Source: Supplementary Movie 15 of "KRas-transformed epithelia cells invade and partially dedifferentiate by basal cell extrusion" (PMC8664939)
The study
The authors use the transparent epidermis of zebrafish embryos as a model simple epithelium. They express oncogenic KRas V12 in scattered cells of the outer layer (periderm), from the krt4 promoter, and follow the cells live by confocal microscopy in anaesthetised embryos.

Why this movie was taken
It is part of following individual KRas V12 cells over time. Green is EGFP, marking cells that carry the KRas V12 construct; the text cites this movie for embryos also injected with a p53 morpholino (p53 knockdown). Magenta outlines cells and is probably the periderm Lifeact-mCherry actin reporter used elsewhere in the paper, but no label confirms this. Whether EGFP is fused to KRas or made as a separate protein is not stated for this movie. Single panel; the printed clock runs from 00:00:00 to 08:42:00, read as hours:minutes:seconds, about 3 min per frame. No scale bar; embryo age and body region not stated.

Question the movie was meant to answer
What shapes do the green cells have, and do their shape, position or number change over time?

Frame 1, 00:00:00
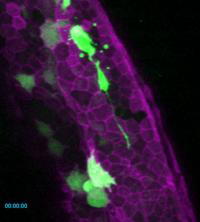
The epidermis of the zebrafish embryo is a thin epithelium whose outer layer, the periderm, seals the surface through tight cell-cell junctions over a basal layer. In such sheets, cells that die or are crowded are normally squeezed out by extrusion, usually apically, so the barrier stays intact. Here scattered cells carry KRas V12, which drives growth signalling and can loosen adhesion and remodel actin, while p53 knockdown should weaken the arrest or death that often restrains such cells. The movie asks whether they keep their epithelial form and place.

At the start, the surrounding epithelium is a continuous mosaic of polygonal cells, outlined by what is probably cortical actin. The EGFP cells are already diverse. Several dimmer ones remain broad or polygonal, as epithelial cells would be, but three bright ones do not: one is elongated with fine spikes and a tapered tail, a neighbour is spindle-shaped, in line with a thin process spanning several cell lengths, and a third has a jagged edge beside rounded cells. These shapes suggest altered adhesion and possibly motility, but one frame cannot show movement or depth. Small round EGFP bodies near the elongated pair may be shed fragments or debris from a dying cell.

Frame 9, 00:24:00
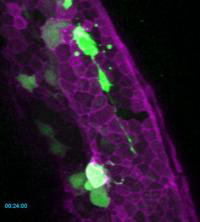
The jagged KRas V12 cell beside the rounded cluster contracts into a compact, rounded body. It keeps its spread, pointed form for about the first 15 minutes, then withdraws its tip and ragged edge within the next nine, leaving thin, curved threads out over the neighbouring cells. These look like retraction fibres, membrane strands still anchored where the edge had adhered. Probable actin signal is now stronger along the retracting side, so actomyosin contraction probably drives the collapse. Polygonal outlines, with no hole, occupy the vacated area, suggesting that this edge lay above or below the sheet rather than fitting into it. Rounding could precede extrusion, division or death, or be part of a motile cycle; the body shows no fragmentation yet.

The elongated and spindle cells largely hold their shape and place, joined or nearly joined by a fine strand. The long process is thinner and beaded, and its tip extends slightly farther.

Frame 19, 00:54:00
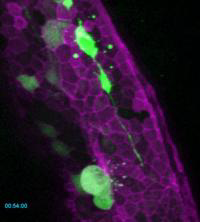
The rounded KRas V12 cell does not stay compact: it swells into a smooth balloon that partly covers its EGFP neighbours. The ballooning is clearest after about 39 minutes; by 54 minutes its outline is about 1.4 times larger in area and its EGFP dimmer, as expected if water influx dilutes the contents, though flattening or a focus shift could contribute. Its probable actin signal fades from the body and concentrates in a patch against the sheet; patch and adjoining band then dim together, so that late loss may be focus. This suggests a contractile anchor with a weakly supported surface bulging outward, as in extrusion or a dying cell. Retained EGFP argues against full rupture, and the lost cortical signal makes mitotic rounding less likely. The retraction fibres break into dots left on neighbouring cells, so the cell is detaching there.

As it lifts away, a dimmer EGFP wedge above the lower neighbour comes into view from about 00:30, while the small round body beside it is covered. Other EGFP cells therefore lie beneath the balloon.

The spindle cell's process advances by roughly one epithelial cell width, mostly after 45 minutes, as its swollen tip thins into a taper. This supports active protrusion while the cell body barely moves.

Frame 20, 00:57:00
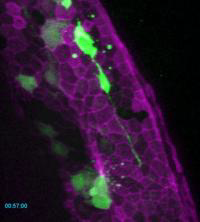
The ballooned KRas V12 cell disappears abruptly: after at least 15 minutes of swelling, the smooth dome and its EGFP are gone within one 3-minute interval. The EGFP cells it had covered are exposed again. The small bright lobe lies where a round EGFP body sat beside the jagged cell at the start, and the tapered body matches the dimmer wedge that came into view as the cell rounded up. Both were therefore most likely neighbours beneath the dome, not remnants of it.

That makes loss of the whole visible cell more likely than shedding of a bulge, although a small basal part could be hidden below. Lytic rupture, or detachment into the surrounding fluid, would both be too fast to resolve here. In early zebrafish embryos, Src-transformed surface cells round up and split into apical and basal parts without caspase activation (PMC6224566), so disappearance alone does not prove apoptosis. The tapered body meets a strong band of probable actin that was already there before the cell rounded, so the band belongs to the sheet or its edge and is not left behind by the lost cell.

The spindle cell keeps its long process, with no clear further advance.

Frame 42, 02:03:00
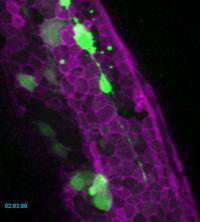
The spindle-shaped KRas V12 cell draws its contents into a compact teardrop while its long process thins to the limit of detection. The tip gains about one and a half epithelial cell widths, at roughly half a width per 20 minutes, but the body barely moves. After about 01:30 the shaft fades into beads with gaps, leaving a brighter segment near the tip. The tip is probably still extending, drawing the membrane out faster than cytoplasm fills it. A continuous tube too thin to detect or a severed one would look the same. The blunt end of the body grows only short spikes.

The elongated cell extends a small lobe towards the EGFP cell above and its body starts to follow, widening its distance from the spindle cell by nearly half an epithelial cell width.

One small round EGFP body drifts about a cell width away as similar bodies stay put. An unlabelled phagocyte may be carrying it, as leukocytes in zebrafish skin take up fragments of Ras-transformed cells (PMC3001901), though a loose fragment could also slide.

In the lower cluster, the retraction remnants fade and no balloon re-forms. The tapered body keeps its EGFP for over an hour, as expected of a living cell exposed when its neighbour was lost.

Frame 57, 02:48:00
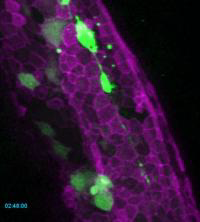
The spindle-shaped KRas V12 cell has stopped gaining ground with its long process, and material is redistributing within the outer part. Its tip barely moves after the earlier steady advance, and the bright end segment separates into beads. The inner bead begins to creep outward by a quarter to a third of an epithelial cell width while the tip stays put. Outward transport, or a swelling sliding along a thin membrane tube, could do this. Almost no EGFP links the beads to the body, so the shaft is either severed or too thin to show cytoplasm. The body stays put and grows short, shifting spikes from its blunt end, probably renewed actin protrusion without a stable leading edge. The strand to the elongated cell persists and looks smoother, while that cell narrows slightly.

The mobile round EGFP body rests until about 02:18, moves roughly a cell width by 02:33, then slows beside a dim EGFP cell. Another small body drifts separately as their neighbours stay put. Such stop-and-go motion fits phagocyte transport better than bulk drift, though no carrier is visible.

The lower cluster is largely unchanged, with no new balloon.

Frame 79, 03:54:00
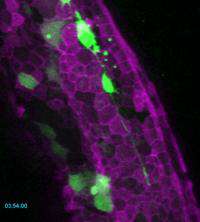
The spindle-shaped KRas V12 cell still holds its long process: the beads give way to a thin, almost continuous EGFP thread, from about 03:21 and clearest by 03:54, running nearly back to the body. The inner bead keeps creeping outward, by nearly one epithelial cell width since 02:48, and closes on the tip, which itself gains almost nothing. Material is thus moving along a connected or reconnected tube and collecting near its end, though a focus change could also help reveal the thread. The blunt end loses its earlier side spikes and tapers, as if the cell is repolarising along the process. Meanwhile the strand to the elongated cell fades to a faint trace, perhaps as that link fails, and the elongated cell's facing end becomes more lobed as its body draws slightly farther away.

The mobile round EGFP body moves onto the dim EGFP cell after about 03:09, while bodies on the other side shift oppositely, at different times. That rules against bulk drift; phagocyte carriage or uptake by the dim cell is possible. The lower cluster persists, little changed.

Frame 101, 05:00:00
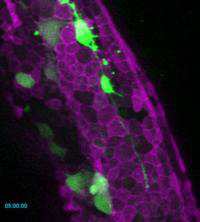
The elongated KRas V12 cell is probably remodelling actin at both its ends and its flanks: its end facing the upper EGFP cell lengthens into a narrow process that meets, or overlaps, that cell by about 04:39, while short spikes project from its side. Its body follows slowly. It is now about 10 pixels, or four-fifths of an epithelial cell width, farther from the spindle cell than at the start, while the surrounding outlines shift much less, so this is protrusion with slow translocation.

The spindle cell's long process remains a thin thread with no clear tip advance, which suggests a maintained rather than growing extension. A side spike regrows from its blunt end, weakening my reading that it was repolarising along the process. The strand between the two cells also did not simply fail: it was clear again until about 04:27, then faded and fragmented, partly perhaps from focus.

The mobile round EGFP body crosses off the dim cell's far edge, making uptake by that cell unlikely; phagocyte carriage remains possible. Three others shift towards the spindle cell by roughly half to one cell width. A new small, dim EGFP body appears from about 04:00 beside a strongly actin-labelled spot away from the main group and stays there; it may have arrived or come into focus. The lower cluster persists.

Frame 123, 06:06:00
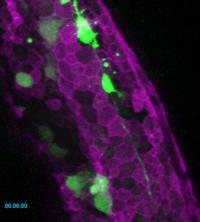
The elongated KRas V12 cell is pulling in its rear while it keeps probing at its edges. Its lower end withdraws by about a third of an epithelial cell width and the body creeps a further quarter width toward the upper EGFP cell, narrowing slightly. The flank spike is longest at about 05:21 and gone by 05:33, and finer spikes then sprout from its thinned upper process from about 05:45. Such turnover suggests brief actin protrusions that fail to anchor on the flanks, while cortical contraction probably brings the rear forward behind the attached upper process.

The spindle cell's long process was not merely maintained, as I suggested: its tip creeps about three-quarters of an epithelial cell width, mostly before 05:45, as the body stays put. The shaft fades into gaps, so membrane is probably being drawn out thinner, although the epithelial outlines also change here, so a focus shift may contribute. The blunt-end spike persists and gains a small terminal swelling.

Between the two cells, the irregular EGFP body rounds up around 05:45, perhaps as tension from the fragmenting strand is released. The mobile round body moves about half a cell width farther from the dim cell. The lower cluster persists.

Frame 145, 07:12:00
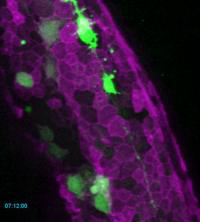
The spindle-shaped KRas V12 cell appears to gather in the round EGFP body that lay between it and the elongated cell. The body closes on it gradually from about 06:27 and meets it by 06:51, when the cell's near end has changed from a smooth taper to a lobed edge that still holds the body at 07:12. Retraction of a membrane bead along the old strand, or capture by a protrusion, could explain this; overlap at another depth remains possible, and engulfment is not shown. The opposite end loses its swollen spike tip and broadens.

The cell's long process lengthens by nearly one epithelial cell width, almost all by 06:18, then stalls. Its shaft is beaded again by 07:12, so extension comes in bursts while the cell body stays put.

The elongated cell keeps cycling short spikes, and its lower edge briefly opens into a loop, consistent with active actin remodelling. The mobile round body drifts another half cell width away from the dim cell. The lower cluster persists without extrusion.

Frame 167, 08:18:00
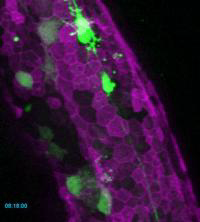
A second KRas V12 cell of the lower cluster is lost, probably by extrusion or death. The tapered body and its small lobe contract together between 07:24 and 07:33 into one smooth, rounded body against the lower EGFP neighbour, so they were parts of one cell. It trails threads that break into beads over the sheet. It swells until 07:48 and is gone by 07:51, within one 3-minute interval, leaving only a faint EGFP haze where it lay. The lower neighbour persists and no gap is seen, so neighbours or an underlying layer probably cover the site. Detachment into the surrounding fluid or membrane rupture could each explain the loss. Rounding, retraction threads, swelling and sudden loss repeat the first episode, about seven hours later.

The elongated cell grows longer, branched spikes from its flanks and lower end, some rich in probable actin, suggesting stronger protrusive activity while its body now holds its position. The spindle cell compacts and loses its blunt-end points, while its long process smooths and advances roughly one epithelial cell width, mostly by 07:42.

One round EGFP body near these cells gains an irregular, partly actin-labelled fringe from about 07:30 and is two linked bodies by 08:18, so it is fragmenting or being pulled apart, perhaps inside an unlabelled cell.

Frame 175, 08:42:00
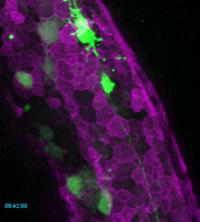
The elongated KRas V12 cell concentrates its protrusion at the lower end: by about 08:30 the branched tuft there resolves into one dominant spike with a side branch, while the opposite flank's spikes shorten towards 08:42. Actin growth is probably being stabilised on a few branches as others retract, while the body holds its position.

The spindle cell shortens and rounds slightly. The bright end of its long process reaches the field edge, the shaft again breaking into beads, so further extension cannot be judged.

The beads left by the departed lower-cluster cell largely fade while the epithelium stays closed and both bright neighbours persist, consistent with clearance of retraction remnants. The mobile round body pauses until about 08:33, then moves roughly a third of a cell width, keeping its stop-and-go pattern. The pair of linked EGFP bodies draws out into a short beaded line.

Overall, KRas V12 cells diverge here: some stay compact and in place, the spindle cell protrudes without relocating, the elongated cell has crept about one epithelial cell width since the start, and the lower cluster has lost two visible cells.

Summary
The epidermal sheet stays continuous while scattered KRas V12 cells within or against it take different courses, probably reflecting differences in actin organisation and adhesion. In the lower cluster, a jagged cell rounds by 00:24, leaving retraction threads, balloons by 00:54, and vanishes within one 3-minute interval by 00:57. A second cell, exposed by that loss, rounds from 07:24 to 07:33, swells until 07:48 and is gone by 07:51. Extrusion or lytic death fits both episodes. No lasting gap is seen, so neighbours or an underlying layer probably preserve the barrier.

The spindle cell extends its process by at least six epithelial cell widths while its body stays nearly in place and becomes compact. Growth runs for the first two hours, almost pauses for about three, then resumes in bursts until the tip reaches the field edge. The shaft alternates between beads and thread, and one bead creeps outward while the tip is paused. The elongated cell sends a process to the EGFP cell above, withdraws its rear and creeps about one epithelial cell width, mostly between 01:00 and 06:00; it carries branched spikes by 08:18. Several dimmer EGFP cells persist with little change.

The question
KRas V12 cells are polygonal, oval, rounded, spindle-shaped or spiky, and many change shape. Comparing 00:00 with 08:42, the elongated cell becomes branched, the spindle cell compacts, and a pointed dimmer cell is a smoother oval by about 04:30. Most bodies keep their place; the elongated cell is the exception, its distance from the spindle cell growing by about a third. The lower cluster loses two visible cells. I saw no division.

The movie answers clearly for shape and well for position, but only partly for number, since depth and overlap are unresolved: a lost cell could leave a dim basal part below. Without controls, it cannot assign these behaviours to KRas V12 or p53 knockdown. Elsewhere, HRas V12 driven by the same promoter gave early apical extrusion and later dynamic protrusions in zebrafish skin (PMC4221567).

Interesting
1. Rounding, retraction threads, swelling and sudden loss occur twice in one cluster. This could be a shared extrusion or lytic death route despite p53 knockdown; seven hours separate the two, so one triggering the other is doubtful. The sequence is clear; its mechanism is uncertain. In early embryos, Src-transformed surface cells split into apical and basal parts without caspase activation (PMC6224566). Side-view imaging with a nuclear marker, a membrane-permeability dye and a caspase reporter would separate apical from basal loss, apoptosis and rupture.

2. The spindle cell grows a very long process without its body following, whereas the elongated cell's body follows its shorter one. Strong adhesion may hold the spindle body, or it may not be a periderm cell. Growth is well supported, identity is not. Layer-specific markers, z-stacks and laser cutting of the shaft would test identity and tension; an EGFP-only control would test dependence on KRas.

3. A small round EGFP body crosses a dim cell between about 03:09 and 04:40, then moves on in a stop-and-go pattern, unlike its neighbours. A phagocyte may be carrying debris, since zebrafish leukocytes engulf fragments of Ras-transformed skin cells (PMC3001901); I am confident of independent movement, less of a carrier. Macrophage and neutrophil reporters, or macrophage depletion, would test this.

